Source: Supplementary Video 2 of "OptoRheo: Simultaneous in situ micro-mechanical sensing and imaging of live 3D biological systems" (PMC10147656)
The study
The authors build a microscope that combines light-sheet fluorescence imaging with microrheology, in which the jiggling of 6 µm polystyrene beads is tracked to measure the mechanics of the matrix around live cells in 3D culture.

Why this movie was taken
It is a time-lapse demonstration pairing cell imaging with local matrix measurements in one field of view. Human MDA-MB-231 breast cancer cells expressing tdTomato are embedded in a peptide hydrogel with unlabelled collagen I, so the matrix is not visible. The view is a single 3D rendering in a gridded box, after deconvolution. The green signal is presumably the tdTomato cells in false colour; the paper does not state this colour. Pink spheres are drawn-in markers for the beads, to scale; their shade represents the local stiffness measured there. Imaging was halted at intervals for bead measurements. Volumes are 10 min apart over 4 h (25 frames; clock printed). Scale bar 50 µm.

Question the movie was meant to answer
How do the cells behave in the gel over several hours, and how does this relate to the matrix mechanics measured at nearby beads?

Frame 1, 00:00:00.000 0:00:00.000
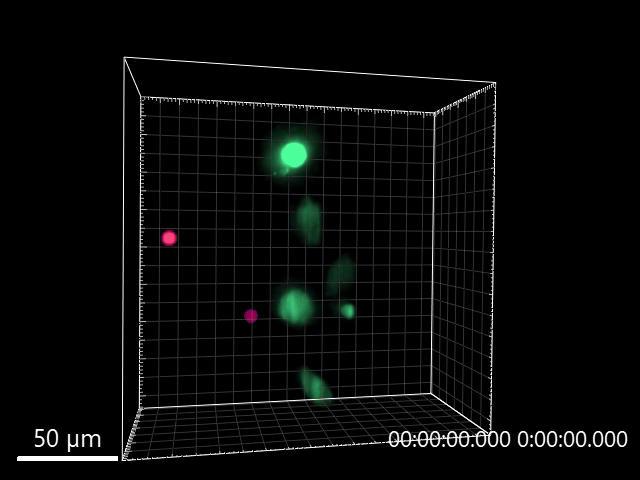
These MDA-MB-231 cells, from an invasive human breast cancer line, sit singly in a soft peptide gel laced with collagen I. In other 3D collagen work, such cells grip fibres through integrins, pull with actomyosin, and squeeze or digest their way through, so the matrix both guides them and is remodelled by them. The beads report that mechanical side: thermal jiggling is more restricted where the surrounding gel is stiffer. The experiment asks whether cell shape and movement over four hours go along with changes in the matrix beside them.

At the start the population is mixed. Two cells are rounded, about 13 and 17 µm across, while three are elongated, up to about 25 µm, suggesting they have begun to spread or polarise, though no long protrusions are resolved. The smaller round cell is by far the brightest in tdTomato; it may express more or be compact and rounded up, possibly for division or in poor health, and small specks beside it could be blebs or debris. A body about 7 µm wide is probably a cell fragment. One bead lies roughly 10 µm from the large round cell in this projection, the other much farther from any cell. By the authors' description the closer bead marks the more compliant gel, about 0.02 Pa against 0.06 Pa at the far one, so the cells sit in a matrix that is not uniform.

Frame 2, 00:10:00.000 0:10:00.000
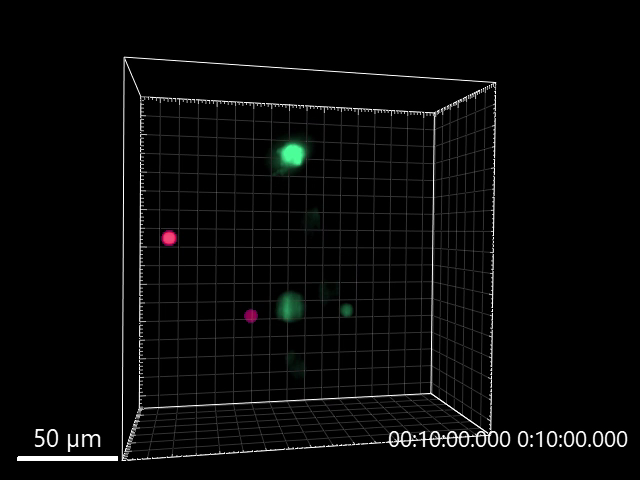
The brightest cell is the clearest sign of activity. Its smooth, round outline has become lobed, with a bulge on one side and a faint tapered extension where the specks lay. This suggests a contractile cortex pushing out blebs or a short protrusion, though stress or early death could look the same, and less saturation may simply expose existing lobes.

The three elongated cells have almost faded, and the large round cell and the fragment are dimmer too. tdTomato is too stable to be degraded this fast, and several separate cells leaking together is unlikely, so bleaching or altered illumination or focus probably explains the fading and the apparent shrinkage. Two of the faint cells now appear roughly 10–15 µm away. That would be unusually fast for this line in 3D, so different parts of the cells may be showing, and migration is not established. Both bead markers keep their place and shade, giving no sign of a stiffness change.

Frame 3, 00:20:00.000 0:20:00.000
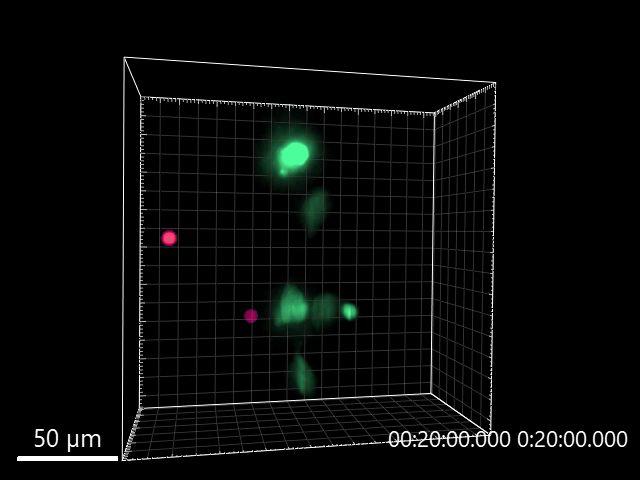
The large cell near the closer bead is changing shape without yet spreading. Its smooth outline has become a blunt triangle about 20 µm tall, with one peak and a corner toward the bead, but its half-maximum area is the same as at the start, about 180 µm², and the corner reaches only about 2 µm beyond the old margin. Actin-driven protrusion at a few points could redraw the edge this way, but so could the cell turning.

tdTomato signal has recovered in every cell at once, so bleaching, which I suggested earlier, was not the main cause of the fading; illumination, focus or processing is likelier. The elongated cells are again clear bodies about 20 µm long, so they had neither shrunk nor died. The dim neighbour has entered the gap between the large cell and the fragment, about 17 µm from where it began. At full signal, partial visibility no longer explains this, so it has probably migrated, though nearly 1 µm per minute is fast for this line. The other two lie only 6–8 µm from their starting places.

The brightest cell now carries a small round knob where the faint extension lay, consistent with a bleb or a retracting protrusion. Its lobes may be hidden by saturation. The bead markers are unchanged.

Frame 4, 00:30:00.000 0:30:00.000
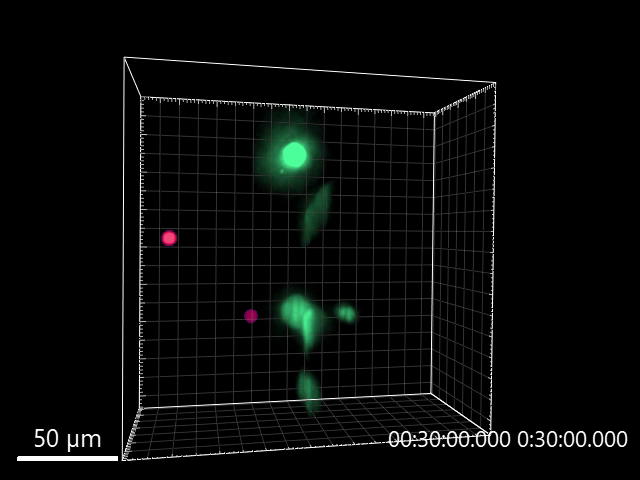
The large cell near the closer bead has not kept its triangular outline: its corner toward the bead is gone and its body is rounded again. That suggests a brief protrusion that failed to anchor in the gel, or just a change in which part was visible. A bright, tapered process about 20 µm long now lies on its far side from the bead. It could be the cell's own new protrusion, but the dim neighbour has vanished from its place beside it, so this may be that neighbour, elongated and overlapping the large cell in projection. Contact between them cannot be confirmed.

The upper elongated cell has lengthened from about 23 to 30 µm and slimmed, consistent with polarised extension. The brightest cell is smoothly round, its knob reduced to a separate-looking speck, which fits bleb retraction or shedding, though glare around this cell may hide a thin neck. The fragment now looks two-lobed, so it may be breaking up. Neither bead marker changes.

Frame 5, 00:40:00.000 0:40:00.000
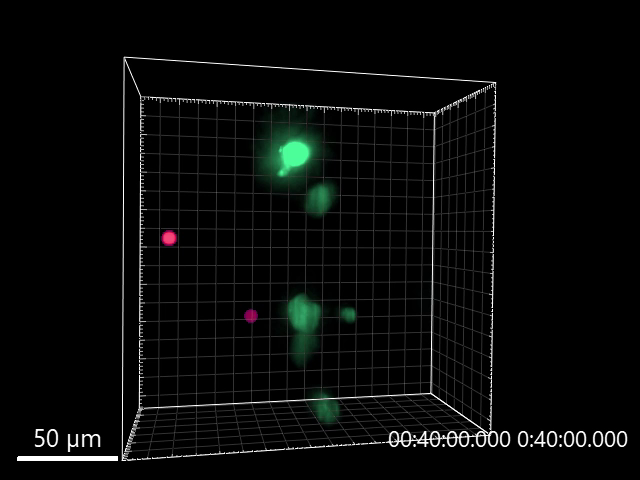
The upper elongated cell has given up the polarised shape it had taken on. It is now a compact oval about 17 µm long, roughly half its former length, with its upper end nearly in place and its lower end drawn in. Actomyosin contraction pulling back a poorly anchored end would fit, though part of the cell may simply be too faint to see.

The brightest cell again bears a knob, now on a clear neck, where the speck lay. It was therefore probably the tip of a thin, persistent protrusion rather than shed material.

Below the large cell, the bright process is gone and a dimmer, broader body about 17 µm long lies there. Its different brightness favours an overlapping neighbour over the large cell's own protrusion. The fragment is one round body again, so my suggestion that it was breaking up looks wrong. The lowest cell appears about 12 µm away, still too fast to trust as migration. Neither bead marker changes.

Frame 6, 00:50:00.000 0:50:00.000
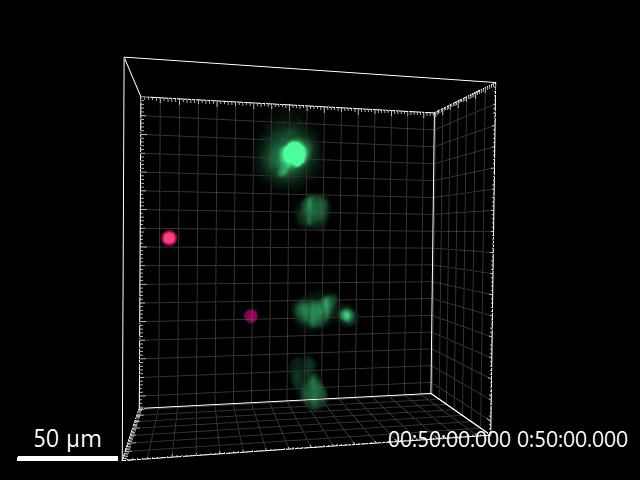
The large cell near the closer bead has drawn out a short, blunt arm of about 5 µm on the side away from the bead, pointing past the fragment. Its edge facing the bead has moved back about 3 µm, so the body is now about 21 µm wide. Protrusion at one end with retraction at the other would fit a cell polarising through actin assembly and rear contraction, but its earlier corner lasted only one interval. The fragment is still separate, a compact round body.

The dim body beneath this cell now lies clear of it, overlapping the lowest cell, which confirms a neighbour rather than a protrusion. Both appear about 10 µm from their former places, in different directions, so simple shared drift cannot explain it; contact between them is unproven. The upper cell stays rounded, and the brightest cell keeps its short process. The unchanged bead shades may be held over between measurements, so they are weak evidence of constant stiffness.

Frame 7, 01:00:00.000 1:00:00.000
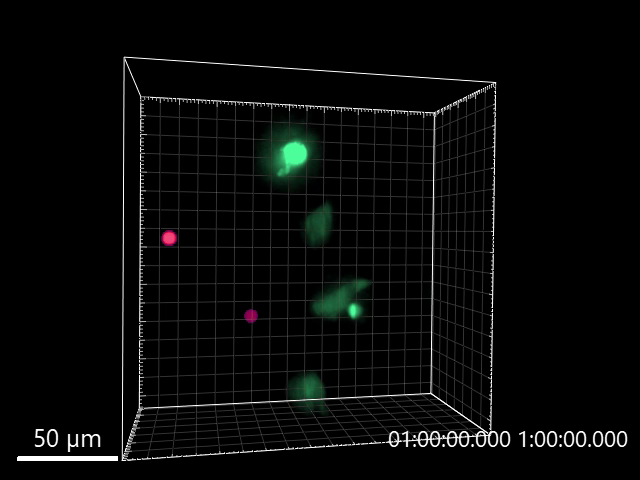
The large cell has followed through on the short arm it put out earlier, which strengthens the case that it is polarising. The arm is now a tapered process whose tip lies nearly 20 µm further out, while the end facing the closer bead has drawn back another 9 µm. The cell spans about 33 µm and leaves a gap of roughly 27 µm to that bead. Actin-driven extension with actomyosin contraction at the rear would explain this. The brightest cell stays in place, which argues against whole-field drift. The fragment has shifted about 4–5 µm the same way, so the cell may be pushing or dragging it directly or through the gel.

The upper cell has re-extended to about 21 µm with a pointed end, so its rounding was temporary. The two lowest cells now appear as one body, probably overlapping in projection; neither fusion nor contact is shown. The bead shades are unchanged, but this does not show that the gel failed to respond, since each shade may stand for a single measurement.

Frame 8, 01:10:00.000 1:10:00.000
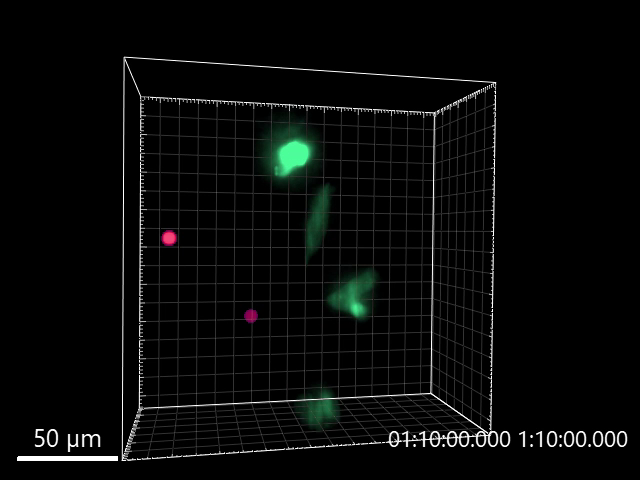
The large cell is carrying its polarity into movement of the whole body. Its rear has drawn in another 7–8 µm, leaving about 35 µm to the closer bead, while its leading arm has moved on about 6 µm and become broader and blunter. Rear contraction keeping pace with actin-driven protrusion would explain this, and three consecutive intervals in one direction make migration more credible than my earlier caution allowed. The fragment's signal now merges with the cell's flank through a bright bridge. The two may be attached, or the fragment may be a lobe of the same cell, but overlap in depth could look the same.

The upper cell has extended at both ends into a thin spindle about 40 µm long, nearly double its last length and along roughly its earlier axis. It may be following a collagen track, though no matrix is visible. The brightest cell's process looks shorter and thicker, and the lowest pair still overlap. Bead shades are unchanged, which leaves the mechanical response to this movement unknown.

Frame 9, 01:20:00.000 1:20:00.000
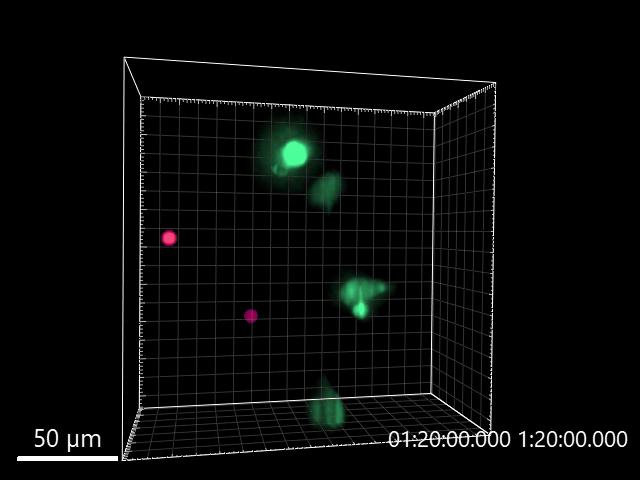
The upper cell has completed an extend-and-contract cycle that moved its body. Its lower end has drawn in by roughly 24 µm while its upper end has gained about 6 µm, turning the 40 µm spindle into a stubby body about 20 µm long with a short trailing point. A firmly held upper end, with actomyosin hauling in the rear, would explain this. It makes real, stepwise migration more credible for this cell, though faint ends may still be missed.

The large cell's rear retracts about another 6 µm from the closer bead, while its leading arm narrows and swings to a new direction, suggesting it is steering. The fragment hardly moves and now joins the body through a thin, straight stalk. This favours a tether or a lobe of the same cell over chance overlap, but does not prove it.

The brightest cell is round again, its process dimmer with a small ring-like, possibly bleb-like end. The lowest pair remain inseparable. Bead shades are unchanged.

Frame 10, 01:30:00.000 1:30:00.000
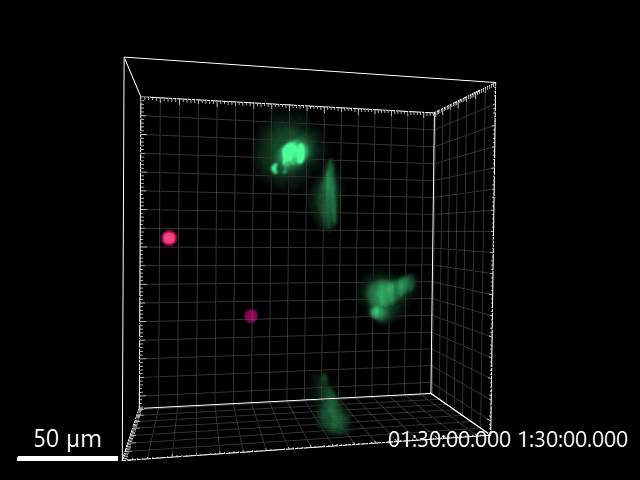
The large cell is now moving as a whole: its rear and its leading tip have both advanced about 13 µm, opening the gap to the closer bead to roughly 53 µm. The fragment has travelled about 8 µm with it and stays against its flank. The thin stalk is no longer resolved, but this shared movement strengthens the case for a tether or lobe. The step is very fast for this line in 3D, yet the brightest cell has not shifted, so whole-field drift is unlikely.

The upper cell has re-extended at both ends to a spindle about 35 µm long, with little shift of its centre. It still lies well above its 1:10 position, which fits stepwise migration, but extension at both ends suggests its polarity is not fixed.

A cleft now divides the brightest cell. Similar lobes appeared earlier and vanished, so blebbing or reduced saturation is likelier than division. The lowest pair look slimmer and remain inseparable. Bead shades are unchanged.

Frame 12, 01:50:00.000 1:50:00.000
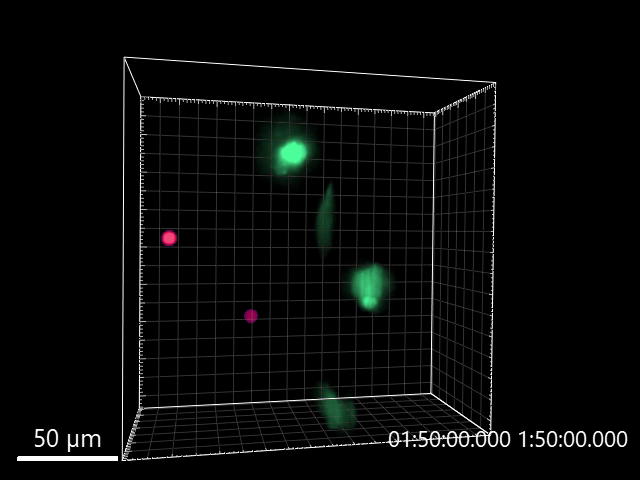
The large cell has lost its polarity and turned back. Its leading arm first thinned while the opposite side bulged, and then the arm disappeared into a compact body about 19 µm wide. Its former rear has moved roughly 7 µm back toward the closer bead, narrowing the gap to about 46 µm. Actomyosin probably pulled in a poorly anchored front while actin protrusion restarted elsewhere, so the earlier run was not lasting migration. The fragment follows this reversal on the cell's underside, further supporting attachment or a shared body.

The upper cell also reverses, inchworm-like: its lower end extended first, then its upper end drew in, carrying a still 35 µm spindle about 12 µm back. Shuttling along one axis suggests a confining track, though none is visible.

The lowest pair briefly separated into a spindle and a round body before overlapping again, arguing against fusion. The brightest cell's cleft vanished without two daughters appearing, so division is unlikely. Bead shades remain unchanged.

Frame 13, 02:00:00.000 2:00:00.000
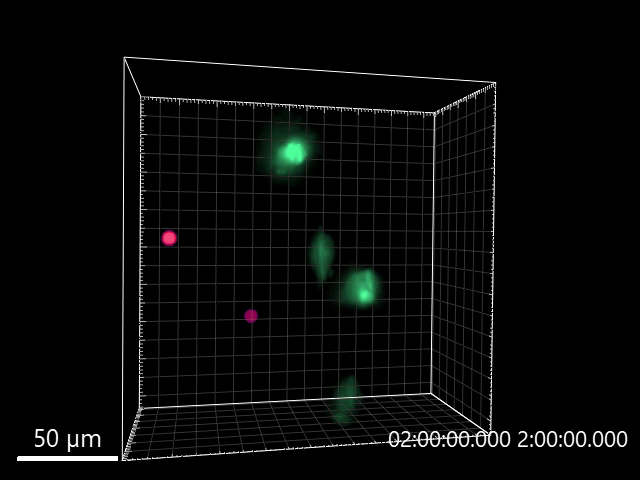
The upper cell keeps running in the direction it took after reversing. Its upper end has drawn in by about 22 µm while its lower end has advanced about 14 µm, so the body has moved roughly 17 µm down the same axis and become shorter and thicker, about 28 µm long. Rear contraction outpacing front extension would explain this, with actomyosin hauling the body toward a held lower end. The step is very fast for this line in 3D, but the brightest cell stays put, so field drift is not the cause. A tiny speck beside the leading end may be a bleb or side protrusion.

The large cell continues back toward the closer bead, though only by 3–4 µm, with a faint, blunt margin on that side. The two cells are now only about 5 µm apart in projection; contact is not shown. The fragment now lies over the cell body rather than at its edge, so it remains associated with the cell. The lowest pair have changed tilt but remain inseparable, and bead shades are unchanged.

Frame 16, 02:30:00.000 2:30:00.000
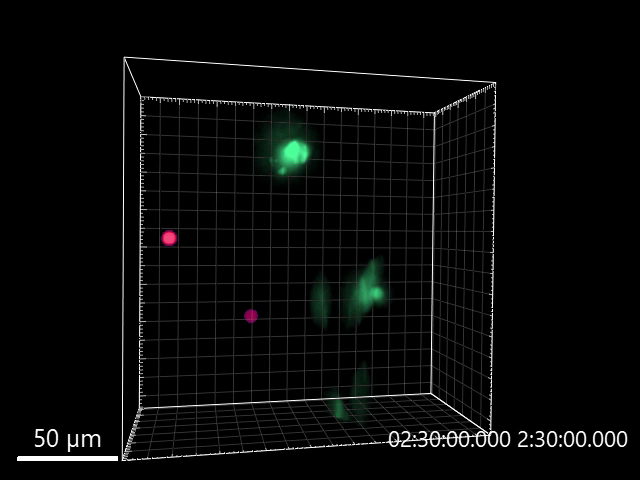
The upper cell is keeping its direction, advancing another 23 µm or so down the same axis and passing the large cell with no contact shown. Unlike its earlier inchworm cycles, it now glides, staying a 27 µm spindle at each step. Front protrusion and rear contraction are probably well balanced, perhaps along an existing collagen track. It covers about 45 µm/h in projection, well above the average 0.2–0.3 µm/min (12–18 µm/h) reported for elongated cells of this line in collagen under strong CXCL12 gradients (PMC13345270), so cell identity still deserves some caution. It is now nearer the closer bead than the large cell is, about 28 µm away.

The large cell stops its return and re-polarises across its old direction. It broadens, extends at both ends, then slims to a tilted body nearly 37 µm long. The fragment now projects from its far flank, still associated after another shape change.

The lowest pair have parted into two distinct elongated cells, further evidence against fusion. The brightest cell again shows its short process while its body stays put. Bead shades remain unchanged, which cannot tell whether the gel responds as the upper cell approaches.

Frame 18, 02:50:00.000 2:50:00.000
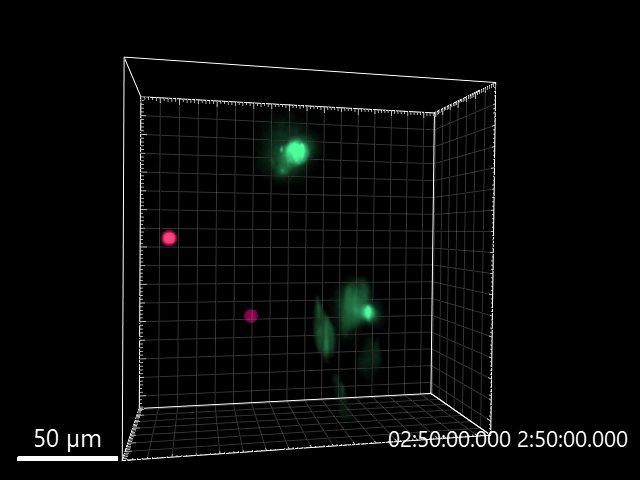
The upper cell has paused after its run: it advanced another 12 µm or so while shortening and thickening, then lengthened again at both ends to about 32 µm with almost no net movement. Contraction released by renewed protrusion would explain this, and its return to two-ended extension suggests polarity has weakened again. It remains about 28 µm from the closer bead.

The large cell first stretched to about 40 µm, with a tapered tip toward the upper cell, then pulled in its far end to form a broad body about 28 µm long. The lower end stayed roughly in place, fitting a held front with actomyosin hauling the rear. The fragment barely moved during stretching but shifted about 10 µm with the contraction, strengthening the case for a mechanical link.

The lowest pair both move toward the large cell, opposite to the upper cell's run, so drift cannot explain either. This convergence may be chance, and no contact is shown. The brightest cell stays put, its process dimmer. Bead shades remain unchanged.

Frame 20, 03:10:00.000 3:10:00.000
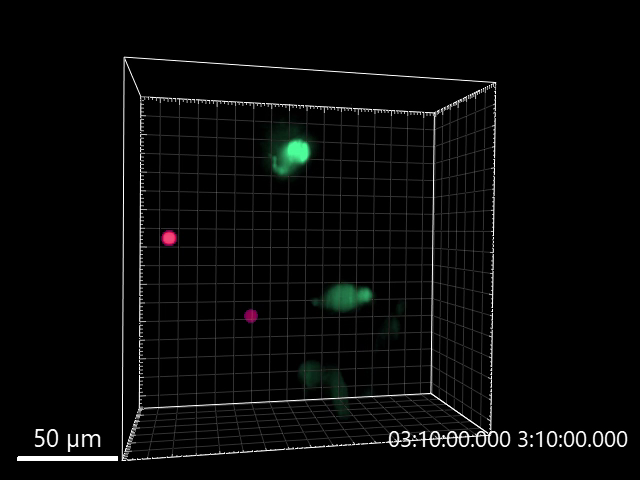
The large cell lets go of the lower end it seemed to hold and turns its long axis by about a quarter turn. It first contracts to a rounded body about 20 µm wide, drawing that end in by some 9 µm, then slims with the fragment at one pole and a small new knob at the other, reaching toward the closer bead, about 28 µm away. A contracting cortex followed by a bleb or actin protrusion would explain this. The fragment moves about 8 µm with the contraction, again fitting attachment.

The upper cell's pause was brief: it resumes its run, about 7 µm as a spindle, then about 16 µm further as a dim, round body 11 µm wide beside the lowest cell. Detachment and rounding is plausible, but it may be seen end-on or only in part; contact is unproven.

The other faint neighbour moves the opposite way, past the large cell, so the earlier convergence was probably chance. The brightest cell's process is now seen as a continuous hook joining its knob to the place where a separate speck had lain since about 2:10, so the hook may have been there before rather than grown now. Bead shades remain unchanged.

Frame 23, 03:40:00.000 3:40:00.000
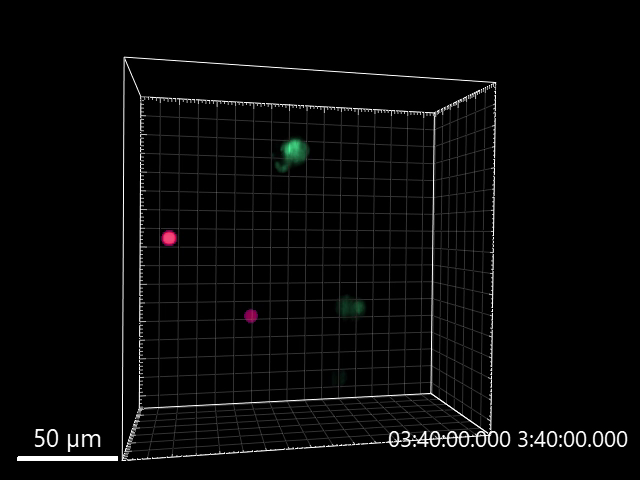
The large cell rounds up and keeps its fragment, which fits a contracting cortex. Its small knob toward the closer bead vanishes within one interval, so a bleb or short-lived protrusion is likelier than an anchored arm. The fragment swings about 6 µm around the body, then both shift about 4 µm away from that bead, still joined, further supporting attachment or a shared body.

tdTomato signal falls in every cell over successive intervals. Dimmer imaging or bleaching explains this better than simultaneous death, so the large cell's final apparent shrinkage is unreliable. The faint neighbour moves on beyond the large cell, briefly round, before fading; the upper and lowest cells can no longer be told apart, so their fate is unknown.

With less saturation, the brightest cell proves to be a single, unevenly bright body with a persistent hooked process, again arguing against division. Bead shades remain unchanged.

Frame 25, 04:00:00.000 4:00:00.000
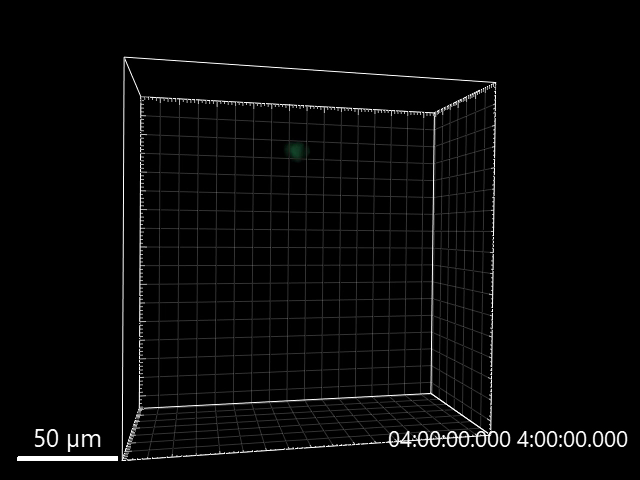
The cells' behaviour can barely be followed any longer, because tdTomato signal keeps falling in all of them. The dimmest cells are lost first and the brightest last, which fits a shared decline in imaging better than separate deaths, though viability cannot be judged. Bleaching may contribute, but the loss is abrupt after three hours of slow decline, so a failing focus or illumination is likelier to dominate. Before vanishing, the large cell and its fragment shift together about 4 µm further from their last position, extending their long association. The gap that opens between them is unreliable, since a thin bridge would fade first.

The brightest cell's hooked process fades from view, leaving a dim round body in its original place. Over four hours this cell stayed anchored or trapped while its neighbours changed shape and appeared to shuttle, so motility differed strongly between cells.

Both bead markers are absent at the end, probably because no measurement is displayed, not because the beads left. Their shades never changed before this. In the authors' companion movie the shades drift through most volumes, so here each marker probably shows one value, held fixed or simply steady. They give a map of two places, softer near the migrating cells, but no record of how the gel responded.

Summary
Invasive breast cancer cells typically move through 3D matrix by extending actin protrusions, gripping fibres and contracting behind. Neither adhesions nor matrix are visible here, so that mechanism is inferred from tdTomato-marked shapes. The large cell begins rounded near the closer bead. By 1:00 it polarises away from the bead, and by 1:30 its whole body has moved, leaving a gap of about 53 µm. It reverses by 1:50, repolarises along another axis around 2:30, and is rounded by 3:40. A small fragment, separate at first, stays with it from about 1:10. A dim neighbour passes beside and below the large cell in the first 50 minutes, about 10 µm per interval. The upper cell alternates between compact (0:40, 1:20) and spindle shapes (1:10, 1:30), then appears to run down past the large cell between 1:50 and 3:10. The brightest cell holds its place throughout, with a short process that comes and goes. From about 3:10 every signal falls, and by 4:00 only that cell remains faintly visible. The abrupt, shared loss suggests failing focus or illumination, perhaps with bleaching, though viability is unknown.

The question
The movie answers this partly. It shows behaviour: compare the large cell at 0:40, 1:20 and 2:30, and the upper cell at 0:40, 1:20 and 2:30. Some cells change shape, shift and reverse within tens of minutes, while the brightest stays put. Steps are unusually large and faint cells are hard to identify, so speeds are uncertain. On mechanics it gives a comparison of places, not a history. The authors report about 0.02 Pa at the closer bead and 0.06 Pa at the far one. The large and upper cells average about 46 and 53 µm from the softer bead in projection, and about 91 and 80 µm from the stiffer one. The immobile brightest cell lies 84 µm from the softer bead and 73 µm from the stiffer. That fits motility in the more compliant region, but two beads and a few cells cannot show cause. Neither shade changes before the markers disappear, although shades do change in the companion movie; each probably represents one value, so whether the cells altered the gel is untested here.

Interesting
The large cell moves toward a fragment about 13 µm from its edge, then the two travel and reverse together. This could mean capture of a dead-cell remnant, a thin tether, or one cell with a dim bridge. Association is fairly certain; its nature is not. Membrane and nuclear labels with faster imaging, plus a death marker, would distinguish these.

The upper cell shuttles along nearly one axis, reversing and later running one way. It may follow a collagen track or a channel it dug. In collagen gels this line tends to backtrack, attributed to confinement by pores or strong adhesion (PMC6853323), which would fit the shuttling. I have low to moderate confidence, because identity is uncertain. Collagen reflection or second-harmonic imaging, sparse multicolour labels and protease inhibition would test this.

The brightest cell remains in place for four hours yet repeatedly shows a process on the same side. It may be viable but trapped, or stressed and blebbing. Its immobility is clear; the cause is not. Actin and viability reporters, with beads placed beside it, would show whether it pulls on the gel.

